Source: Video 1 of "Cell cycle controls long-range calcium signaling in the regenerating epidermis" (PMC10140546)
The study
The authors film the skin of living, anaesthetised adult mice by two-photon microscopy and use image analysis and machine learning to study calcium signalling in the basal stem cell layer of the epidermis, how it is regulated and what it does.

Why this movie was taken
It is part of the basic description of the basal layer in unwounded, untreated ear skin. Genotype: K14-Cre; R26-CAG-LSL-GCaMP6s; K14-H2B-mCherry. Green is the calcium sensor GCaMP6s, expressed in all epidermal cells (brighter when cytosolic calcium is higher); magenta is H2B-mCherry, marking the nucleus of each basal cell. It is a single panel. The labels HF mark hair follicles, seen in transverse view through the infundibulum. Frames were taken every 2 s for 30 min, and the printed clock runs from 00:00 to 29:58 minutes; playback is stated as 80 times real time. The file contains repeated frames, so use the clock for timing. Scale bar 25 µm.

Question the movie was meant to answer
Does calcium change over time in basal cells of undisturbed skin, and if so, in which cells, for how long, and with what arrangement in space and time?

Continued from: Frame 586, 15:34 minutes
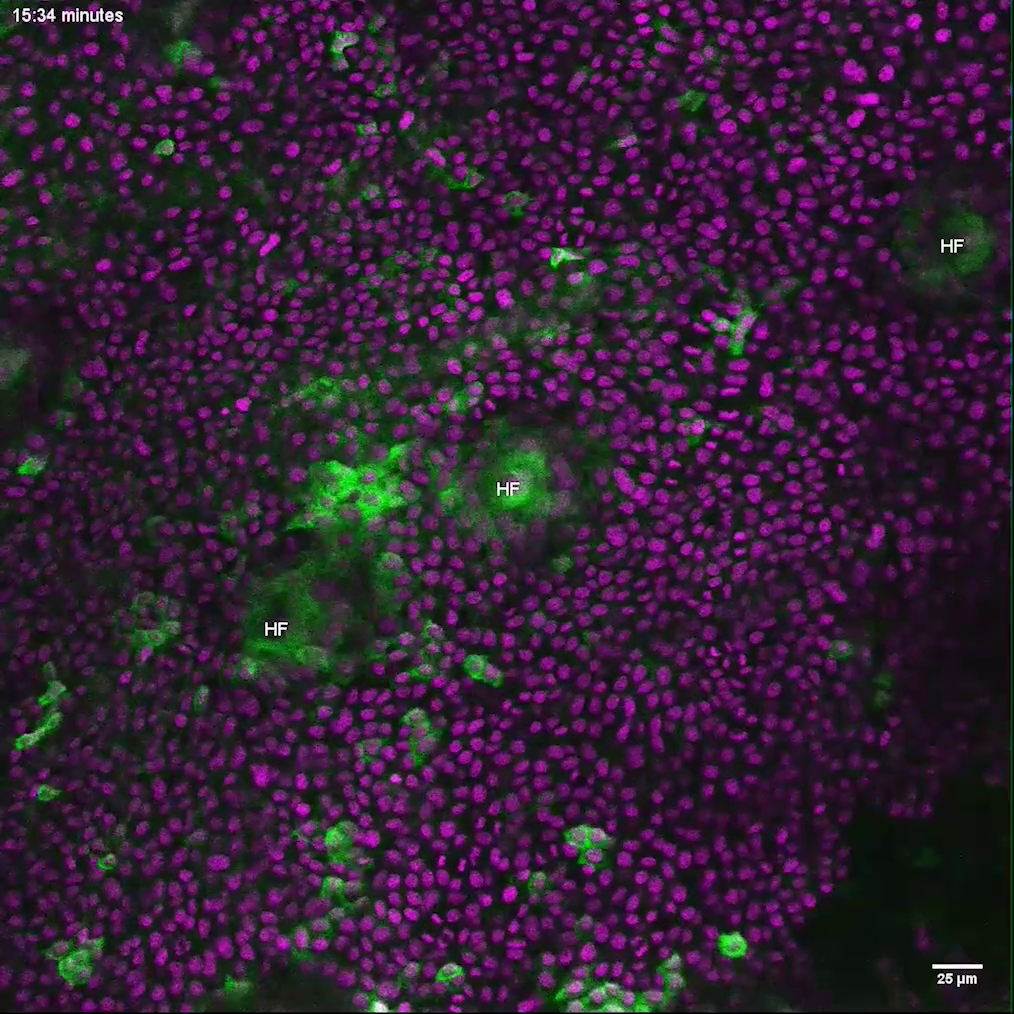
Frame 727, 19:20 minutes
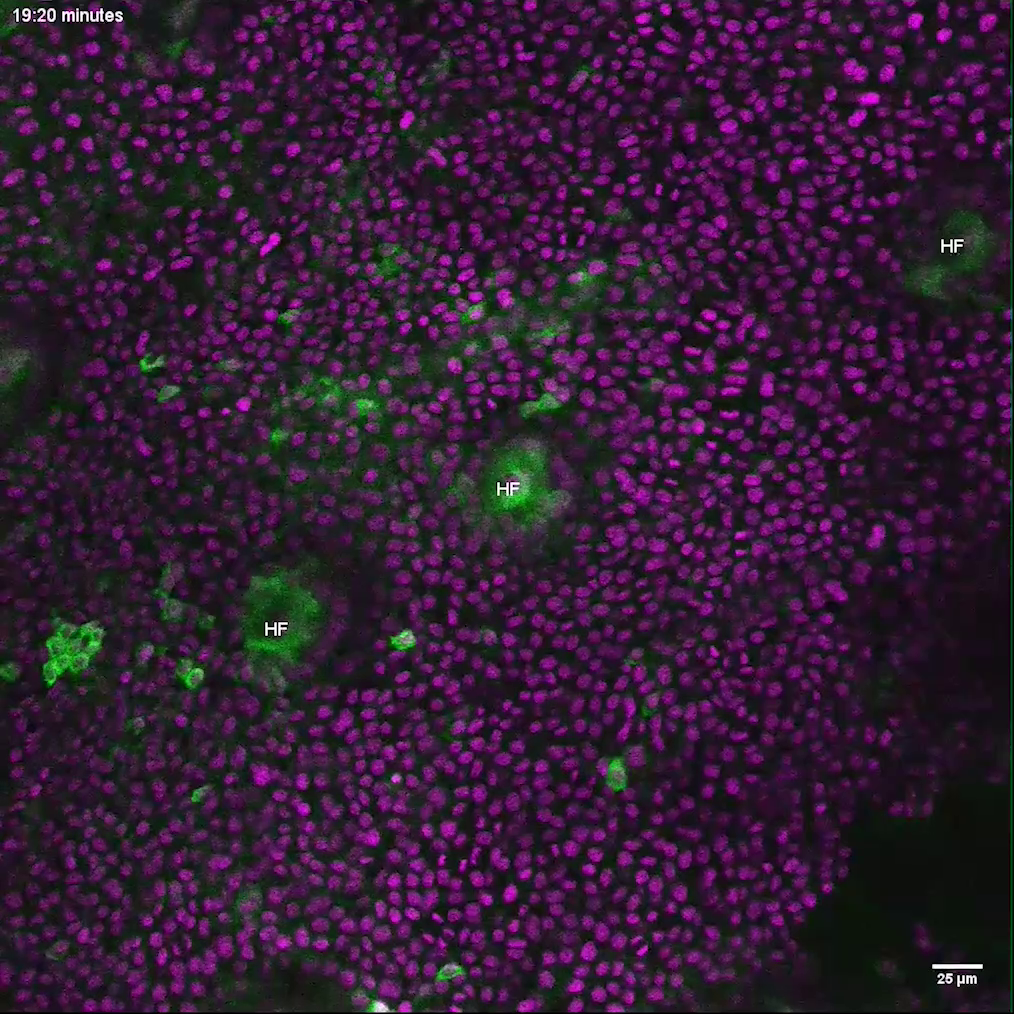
Basal cells have moved into a lull: large groups dissolved and only single cells and small clusters replaced them, so that about 1% of basal cells are lit at a time compared with about 9% at 13:12. The bridge core had shrunk to a few dim cells by 16:12 and did not re-fire, and the bottom clusters were gone by 16:50. Fewer active cells probably means fewer starting points for relay. Store depletion or receptor recovery may contribute, but many quiet cells had not recently fired.

Local activity continues. The middle follicle's lower wall flared at about 16:08 for under half a minute. A tight cluster well above that follicle flared at about 18:25, dimmed by 18:40 and flared again at about 18:50, probably the same cells re-firing within half a minute. Below and right of the follicle, one cell lit from about 17:30, gained two or three neighbours by 18:00 and dimmed by 18:42; an adjacent cell is bright now, after a pause too long for simple handover.

Far left of the lower follicle, one cell lit alone at 19:04 and about ten touching cells were bright by 19:10, a group now roughly 30 µm across. A lone starter joined outward within seconds favours rapid local relay over a shared trigger. This neighbourhood fired earlier, so it can respond repeatedly.

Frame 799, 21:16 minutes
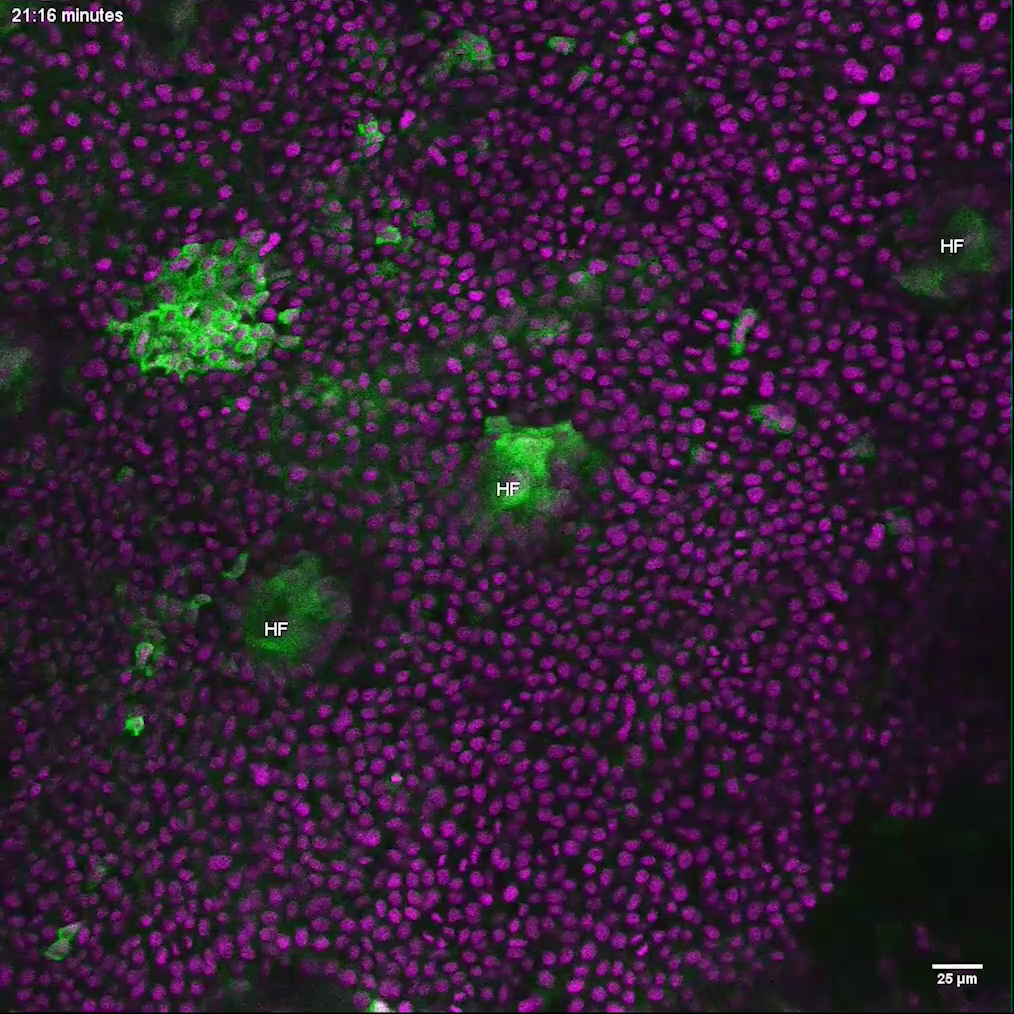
Basal cells in the long-quiet upper left have ended the lull with one of the movie's largest shared calcium rises. One or a few cells lit at about 20:15 and became a patch about 50 µm wide by 20:38. Recruitment then ran first toward the top edge of the sheet and, after 20:56, also toward the lower follicle, reaching roughly 50-55 cells across about 90-100 µm by 21:16. The patch's radius grew at about 0.8 µm/s at first and roughly half that later, a little slower than the bridge's leading edge, and this favours relay, probably through gap junctions or ATP. A radially spreading rise at about 0.95 µm/s has been measured in mouse ear basal cells before (PMC5919969). Those always began around hair follicles, whereas this one began about 100 µm from the nearest visible follicle. The starting cells are still bright, so the group is again expanding rather than travelling.

Other rises stayed local. The far-left group grew only slightly by 19:40 and was nearly dark by 20:18, while a compact cluster above the middle follicle dimmed within tens of seconds. On that follicle's upper wall, a broad band of flat-looking, perhaps suprabasal, cells lit within seconds at about 21:12-21:15. Since low activity gave way to such a large event, the lull probably reflected few effective triggers rather than a sheet unable to respond.

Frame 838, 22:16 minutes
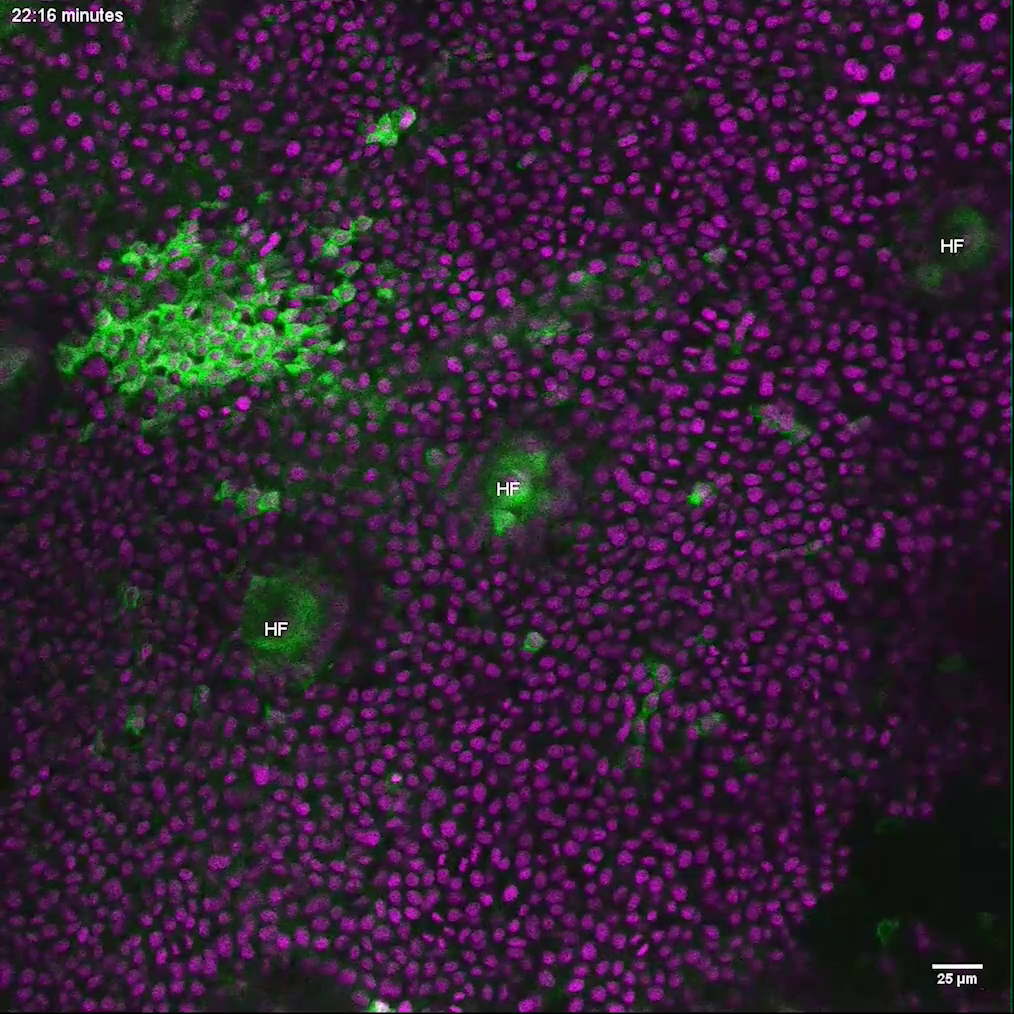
Basal cells in the upper left are still recruiting neighbours, but more slowly, and recovery has begun inside the same group. Since 21:16 the active patch has widened from about 100 to 150 µm and roughly doubled, from about 50 to 100 lit cells, making it the largest so far. Its two ends advanced at about 0.4 µm/s, about half the pace of its first half-minute, so the relay is probably weakening. Toward the follicles on its right, new cells lit singly, leaving gaps. From about 21:48 the upper interior dimmed while its rim and the lower part stayed bright. That upper region joined after the starting cells, so recovery does not simply follow the order of onset; cells probably differ in calcium release, entry or pumping.

Elsewhere, a loose cluster left of the lower follicle flared at 21:48 and was mostly gone by 21:58. Above that follicle, one cell was followed by two touching neighbours over about 20 s, fitting local handover. The flat-looking band on the middle follicle's upper wall, lit for only about 10 s, faded by 21:26, and the lower wall lit at about 21:41.

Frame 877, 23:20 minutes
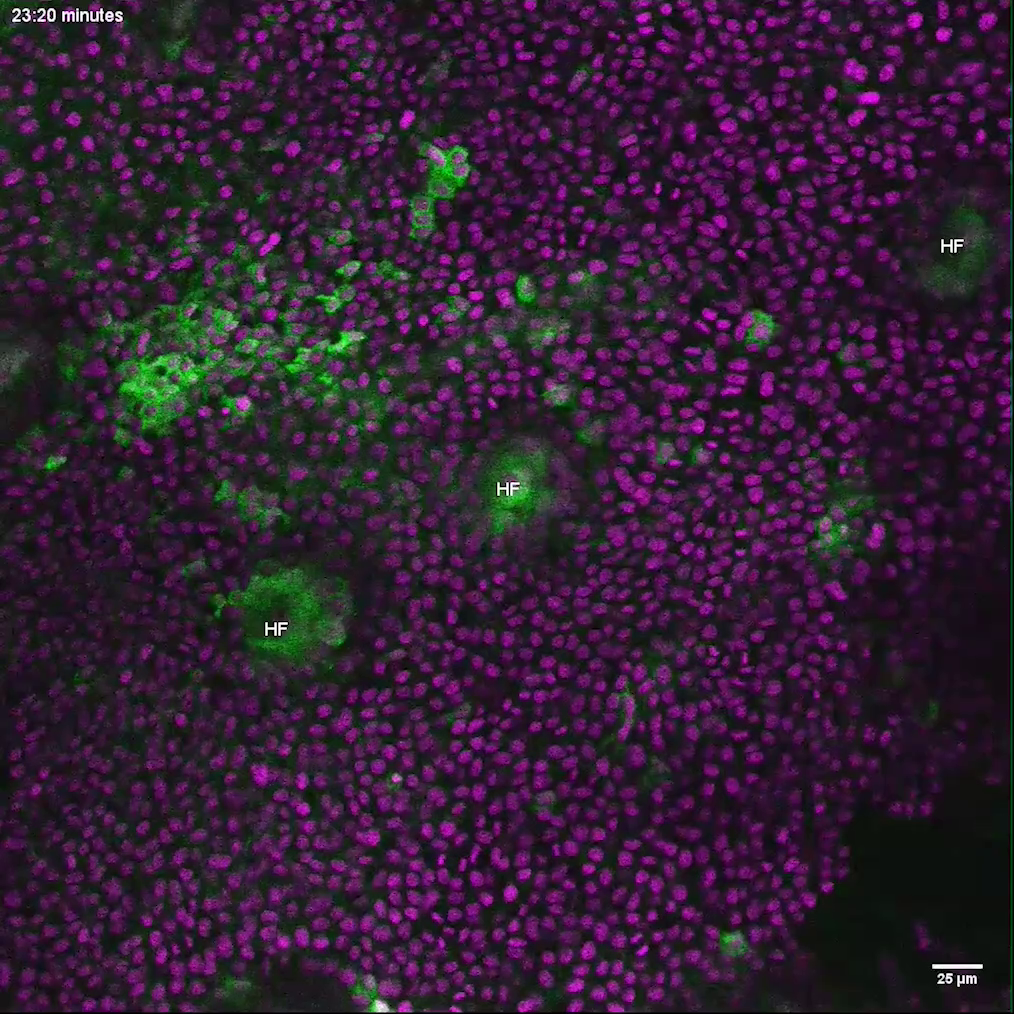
Basal cells in the upper left are ending their shared calcium rise unevenly, and part of the group has risen again. The patch kept most of its extent through 22:48, then dimmed broadly by 23:02. Within the next 10 s, ten or more touching cells at its lower left edge brightened strongly, and they remain lit. Some had already been active, so at least part of the group can probably restart release before its neighbours have recovered. Others just below may be new recruits.

Above this group, a long-lit focus faded by 22:48, and cells about 30 µm away lit by 23:02, then extended as a chain toward the follicles. One cell now in that chain had apparently fired alone around 22:40-22:48 and gone dark, so a single cell can probably re-fire within about half a minute.

Far right of the middle follicle, a cluster about 40 µm across rose between 22:48 and 23:02 and has nearly gone, another fast, brief event. On the lower follicle, wall cells flared by 23:02 and are weakening; these may be suprabasal.

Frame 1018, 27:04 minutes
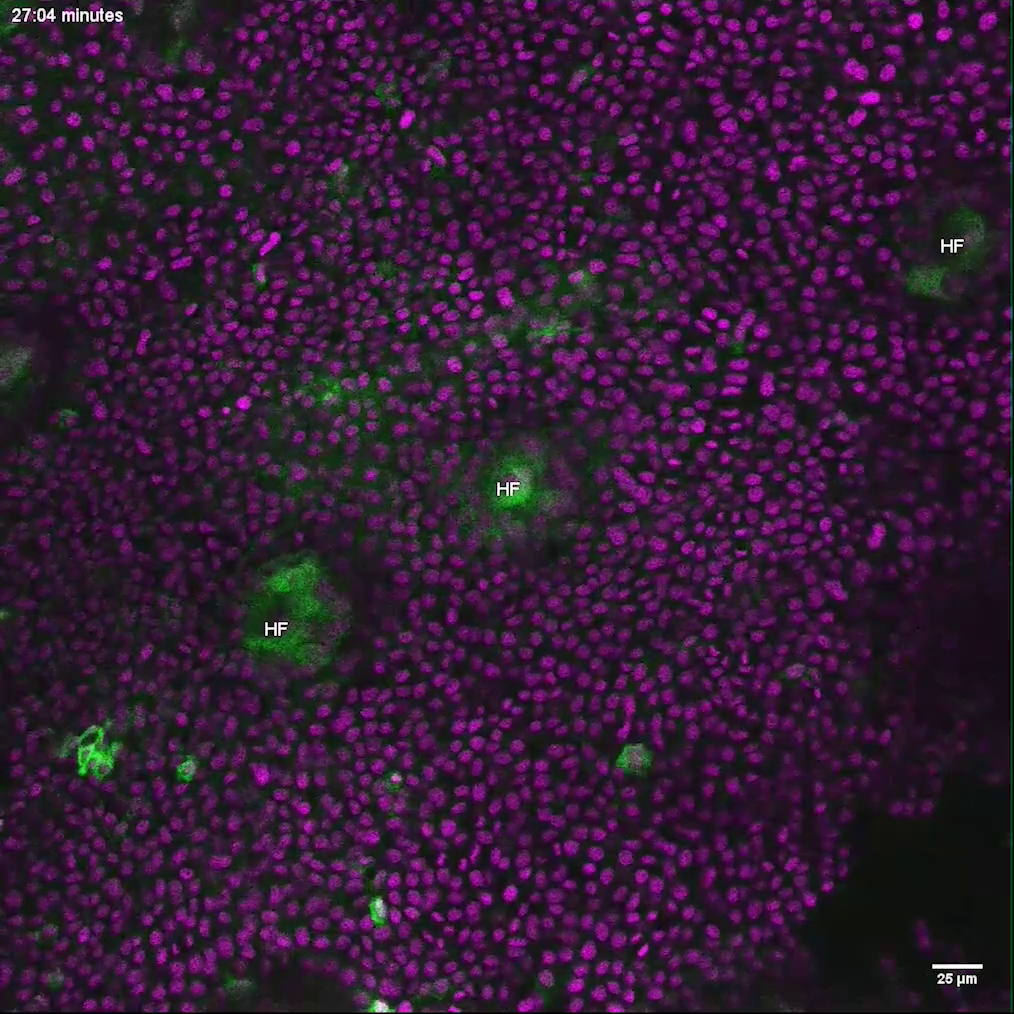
Basal cells in the upper left have ended their shared calcium rise, and the sheet has returned to single cells and small clusters; around 24:40 fewer than 1% of basal cells were lit, the quietest moment so far. Nearly all of the patch, including the re-brightened lower edge, was dim by 24:00, so that flare did not restart the large event. Single cells then lit across the ground toward the two central follicles, but were quiet by 24:38.

Inside the spent patch, one cell was bright at about 24:35, went quiet, rose again from 25:15 with close neighbours until about 26:05, then faded. Recent firers may be partly refractory, though foci elsewhere also stayed small. The compact group above the patch, active until about 24:15, was dark from 24:42 to 26:00, bright at 26:10 and dark now. Probably the same cells fired again, so their stores can recover within about two minutes.

Below and left of the lower follicle, a small focus lit at about 26:06, weakened at 26:30 and strengthened again; only now, after nearly a minute, is it gaining neighbours as a cluster about 25 µm across, consistent with local relay. A round cell below the middle follicle, lit at about 25:40-25:55 but not at 26:30, is bright again without neighbours, suggesting repeated solitary firing.

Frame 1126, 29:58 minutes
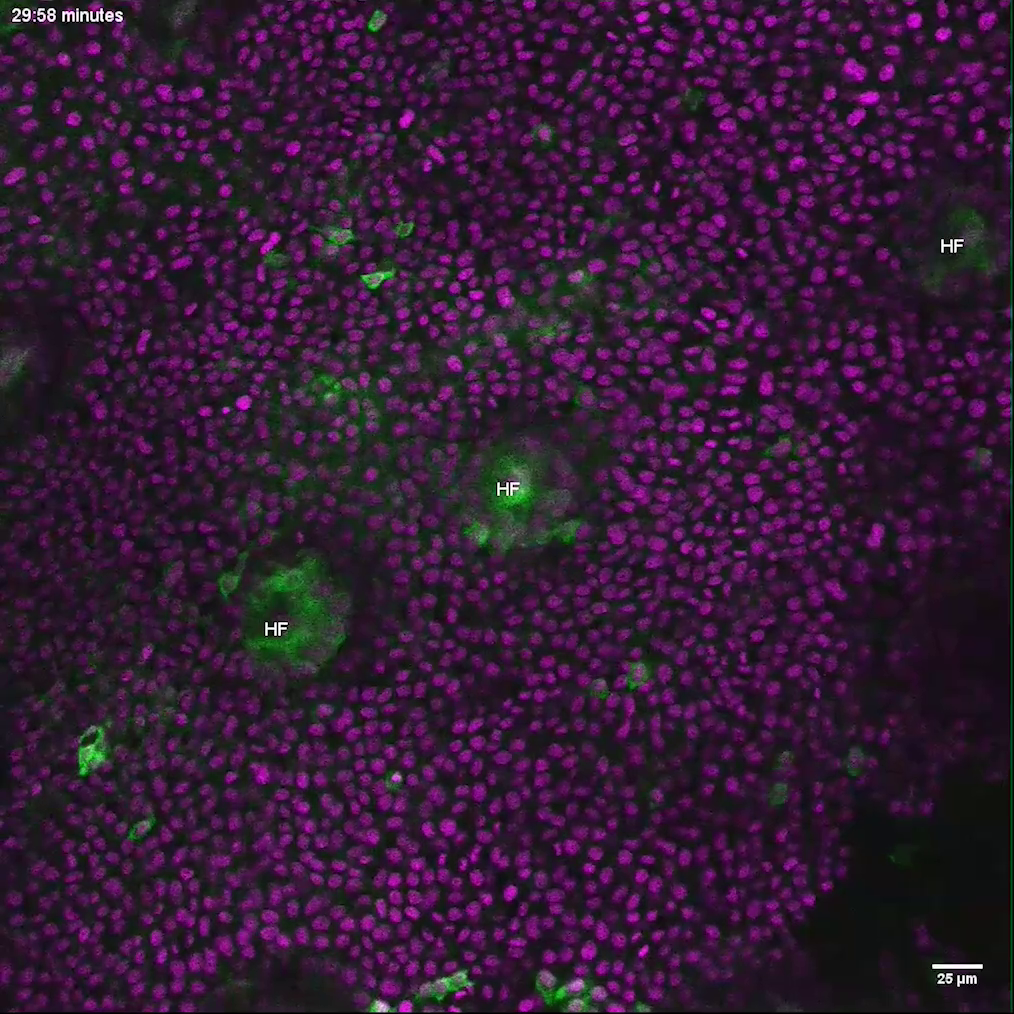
Basal cells left of and below the lower follicle have shared one more large calcium rise and almost completely recovered from it. The 25 µm cluster at 27:04 recruited neighbours on all sides, reaching about 40 cells across some 95 µm by 27:36 and peaking at about 28:14 with roughly 70 cells across 110-130 µm. Its radius grew at about 0.6-0.7 µm/s, then at about half that, again favouring relay through gap junctions or ATP. A thin limb extended toward the follicle, gaps opened by 28:34, and cells shut off patchily until few were bright at 29:32.

The starting cell, lit for nearly a minute before the group formed, stayed bright through 29:00, weakened, and is bright again now without a surrounding group. Probably the same cells can restart release while neighbours are still refractory.

Other clusters stayed small and brief. One near the top edge, the compact group above the old upper-left patch, fired again from about 27:10 to 27:40, about a minute after its last flare; new ones light the bottom edge. Undisturbed basal cells therefore signal throughout, mostly in small local groups lasting seconds to minutes, with occasional large relays but no sheet-wide wave seen.

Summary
Basal stem cells of unwounded epidermis repeatedly raise and lower cytosolic calcium, reported by GCaMP6s, while their H2B-mCherry nuclei stay largely in place. At most times, single cells or small clusters were active among mostly quiet neighbours (00:00, 09:06). Some foci instead recruited neighbours into large groups: far left of the lower follicle (about 06:58-08:40), between the two central follicles (12:22-15:34), in the upper left (20:15-24:00) and left of and below the lower follicle (27:04-29:32). The large groups generally grew from small foci at roughly 0.4-1 µm/s, slowing as they grew, probably through gap junctions or released ATP; the two largest reached about 70-100 lit cells. Early members often stayed bright as others joined, so groups expanded rather than travelling as narrow waves. Other groups of about ten cells rose together within about 4 s, sometimes around one cell already lit. Recovery was patchy, probably because cells differ in calcium release, entry and pumping, and many sites fired again within half a minute to two minutes. Activity was lowest around 18:00-19:20 and 24:40, yet a large group followed each lull. By 29:58 only scattered cells and small clusters remained bright.

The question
Yes, calcium changes over time in basal cells of undisturbed skin, and the movie shows this clearly. Of about 2,000 basal cells measured, usually 1-6% were lit at a time (about 9% near 13:12, under 1% at 24:40), and roughly half to two-thirds, depending on the threshold, were lit at least once in 30 min. A typical rise lasted about 13 s, but one in ten exceeded about 70 s, and groups stayed active for tens of seconds to about four minutes. Activity appeared across much of the sheet, often near the follicles but also far from them; two of the large groups began about 100 µm from the nearest visible follicle. The arrangement ranged from lone cells to clusters and expanding groups (13:12 shows several at once), matching the single, clustered and radially spreading patterns, the last at 0.95 µm/s, described before in mouse ear (PMC5919969). I saw no sheet-wide wave. The movie answers only partly which cells signal: it shows location, not cell-cycle or differentiation state, and does not identify the spreading molecule.

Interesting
1. Recruitment seems to have two speeds: up to about 1 µm/s in the large groups, but about 5 µm/s or more when whole clusters light within about 4 s (01:16-01:20, 07:20-07:24, 14:42-14:45). Different routes, or different coupling strength, could explain this. Confidence is fairly high for the speeds, low for the cause. Connexin 43 is the main connexin of basal keratinocytes (PMC7602205), but in a companion movie of the same study one cluster about 50 µm across stayed lit for over two minutes in connexin 43-knockout skin, so local groups may not need it. Compare both speeds in that knockout and with ATP signalling blocked.

2. The group that lit below and right of the middle follicle at 12:22 rose and sagged repeatedly, with peaks near 12:34, 13:06 and 13:51, mostly in the same cells together. Coupled store release and refilling could do this. Confidence is moderate, from one group. Look for the same rhythm in other groups and test whether it needs gap junctions.

3. Most dark spots inside the active group at 13:12 contain no H2B-mCherry nucleus, so they are probably gaps or unlabelled immune cells rather than silent stem cells; at least one does hold a nucleus. Confidence is moderate. Label Langerhans cells and epidermal T cells in the same mouse.

4. In the upper left, one cell with an unusually bright, elongated nucleus was lit in long bouts (about 04:22-05:32, 08:00-10:36 and 11:20-14:19) with few neighbours joining, and the nucleus was unchanged at 29:58. It could be a cell preparing to leave the layer or a stressed cell. Confidence is low. Follow it for days with differentiation and death markers.

